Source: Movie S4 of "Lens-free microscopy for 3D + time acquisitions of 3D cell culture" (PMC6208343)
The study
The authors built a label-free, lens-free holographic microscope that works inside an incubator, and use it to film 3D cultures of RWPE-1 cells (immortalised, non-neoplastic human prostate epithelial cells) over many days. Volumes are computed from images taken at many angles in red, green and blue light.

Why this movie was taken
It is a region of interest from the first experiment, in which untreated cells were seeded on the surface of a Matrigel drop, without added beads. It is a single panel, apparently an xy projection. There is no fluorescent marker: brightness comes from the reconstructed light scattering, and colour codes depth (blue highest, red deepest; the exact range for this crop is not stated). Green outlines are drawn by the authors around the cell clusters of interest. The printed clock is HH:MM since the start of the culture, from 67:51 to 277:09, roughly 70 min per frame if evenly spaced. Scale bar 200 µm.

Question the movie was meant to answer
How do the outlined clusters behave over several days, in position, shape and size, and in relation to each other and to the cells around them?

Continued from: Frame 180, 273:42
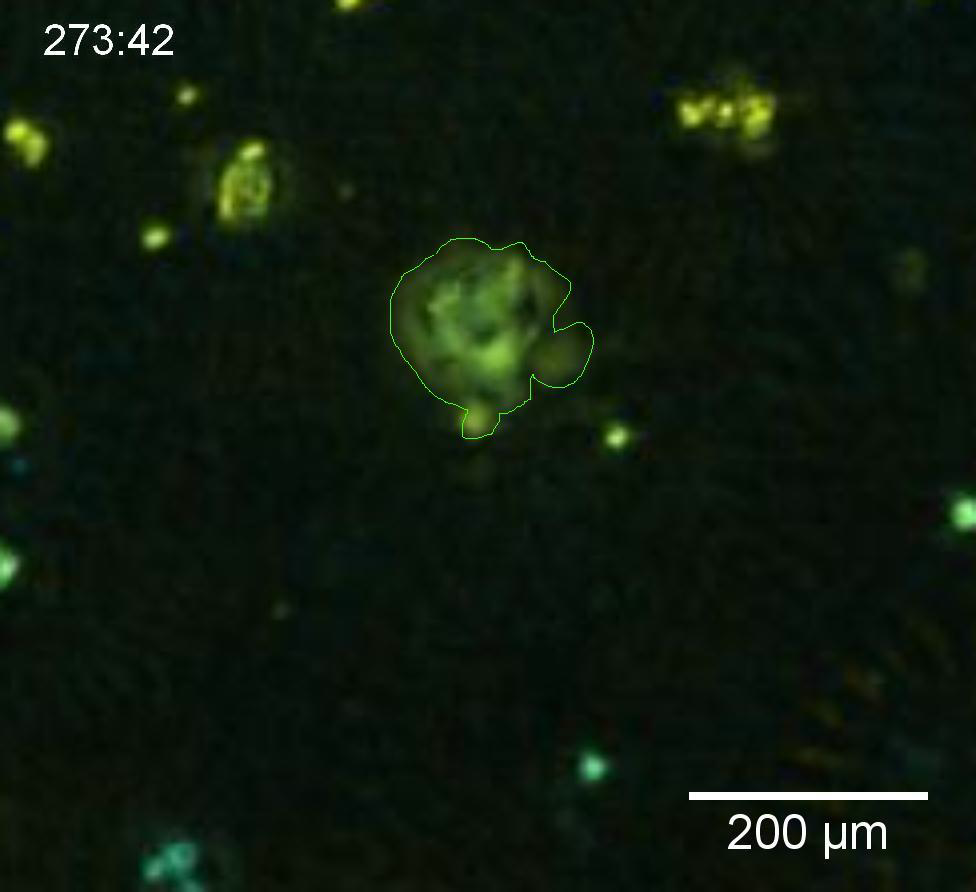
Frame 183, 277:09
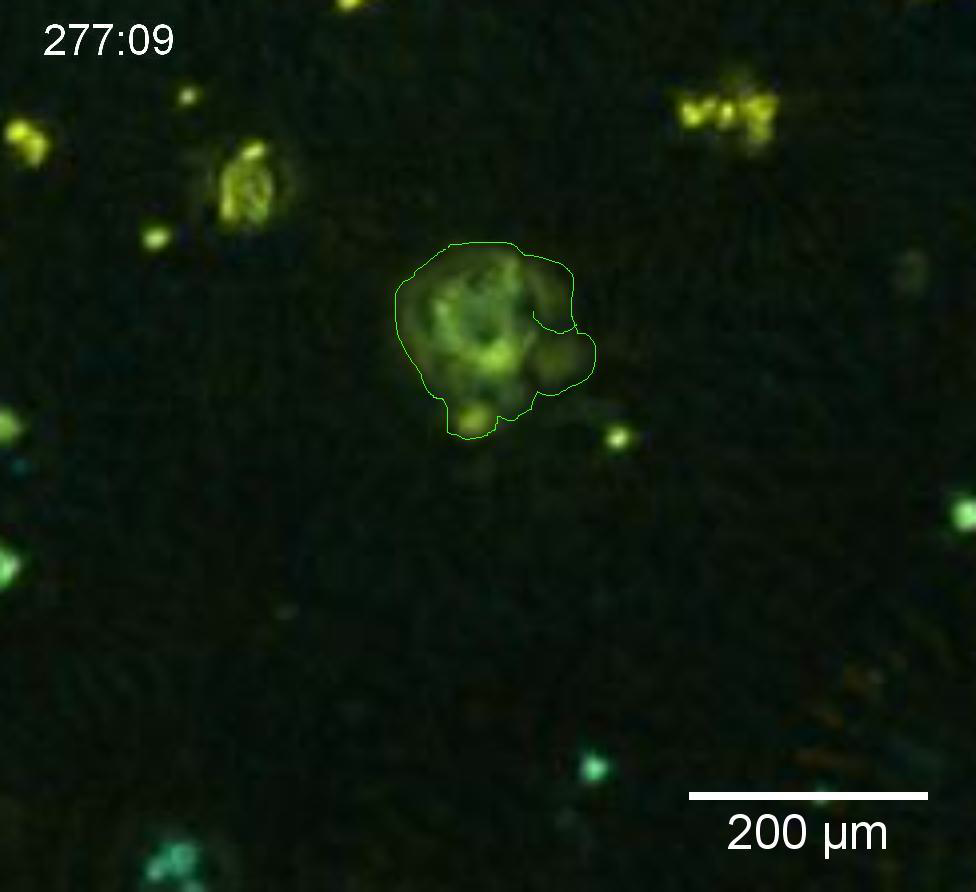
The merged cluster has settled into a near-balance over these last 3.5 hours: its body stays about 150 µm across, with no new arm, capture or hauling. Cell-cell cohesion and actomyosin tension probably now hold the margin against the grip of the few edge cells. The bright knob broadens slightly but gains no ground, and the smooth side bud stays attached; the changing notch beside it is mostly how the outline is drawn. Inside, a brighter ring around a dimmer centre keeps its place, so cell rearrangement has slowed. That could be an early cavity or just packing, and a few hours cannot show polarity or a lumen.

The compact neighbour and nearby singles also hold still, so the quiet is shared. Maturing contacts, a changed matrix or tiring cells after eleven days could explain it. Only a faint body between the two clusters disappears, by 276:00, joining neither.

Across the movie, then, the two outlined clusters moved, merged and enlarged largely by capturing neighbours, with division unresolved.

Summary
RWPE-1 clusters on Matrigel behaved as loosely held, contractile collectives that grew largely by capturing neighbours. From 67:51 to 92:00, two clusters that began about 480 µm apart extended arms, exchanged cells with their surroundings and approached each other. They linked through a one-cell-wide bridge at about 94:18, which shortened, thickened and disappeared by 101:12. Until about 162:09 the merged body travelled by reach, hold and haul: a tip cell stayed nearly fixed, the rear closed up, and the arm was often absorbed. Probably integrins anchored the tip, cadherins transmitted load and actomyosin pulled, but no molecule was imaged. After capturing a group at 161:00, the body drew it back in, reversed by 182:51, shed a tip group at 195:30, and twice lost its hold on a captured cell, by 209:18 and 215:03. The shed cells crossed about 190 µm to join another group. From about 221:57 it mainly reshaped in place, ending as a rounded body about 150 µm across with attached buds. Neither division nor a stable lumen was resolved.

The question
The movie answers this partly: clearly for behaviour, poorly for mechanism. The outlined clusters do not stay put. They approach (88:33, 92:00), bridge (97:45), fuse (102:21), migrate (108:06–162:09), reverse (188:36) and nearly stop (247:15–277:09). The merged body's centre ends roughly 175 µm from its position at 97:45, having gone farther and come partly back. Its shape alternates between armed and rounded, and its size rises mainly through merger and capture. Relations with neighbours are selective: many join, some leave, and the nearby rounded cluster never fuses with it. About 70-minute sampling, a projected view and no labels leave individual cell fates, adhesion, force, division and true volume unresolved.

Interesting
Size changes in steps. The outlined area is about 19,000 µm² when first bridged, about 13,000 once rounded (120–135 h), about 20,000 soon after the group captured at 161:00, then about 18,500 at the end. Rounding hides cells in depth and capture adds them, while little net growth follows. I am fairly sure of the steps, less of cell number; segmented volumes with division and death reporters would test it.

A contracting bridge between aggregates resembles the coalescence described in Matrigel for breast tumour and melanoma cells, where non-tumorigenic breast lines and melanocytes did not coalesce (PMC5338862). These non-neoplastic cells do, so the behaviour may depend on tissue or on seeding cells on the gel.

Neighbours sometimes moved before visible contact (102:21–108:06, 158:42). Traction through the gel could pull or guide them, though chemoattraction or unresolved protrusions remain possible. Confidence is low to moderate, because nearby exceptions exist. Embedded beads, myosin inhibition and cutting the gel between cluster and neighbour would separate these.

The depth signal of nearly all cells, including near-stationary singles, shifts deeper by 277:09, with a roughly 25 µm sideways displacement of several; the full-field film of this culture shows the same depth trend. Shared gel settling or softening fits better than every cell invading, but reconstruction or stage drift could mimic it. Beads and cell-free drops would test it, with protease inhibition testing for matrix digestion. Separately, small bodies vanish across the whole culture between 232:18 and 233:27, so changes in that step should not be read as local cell behaviour.

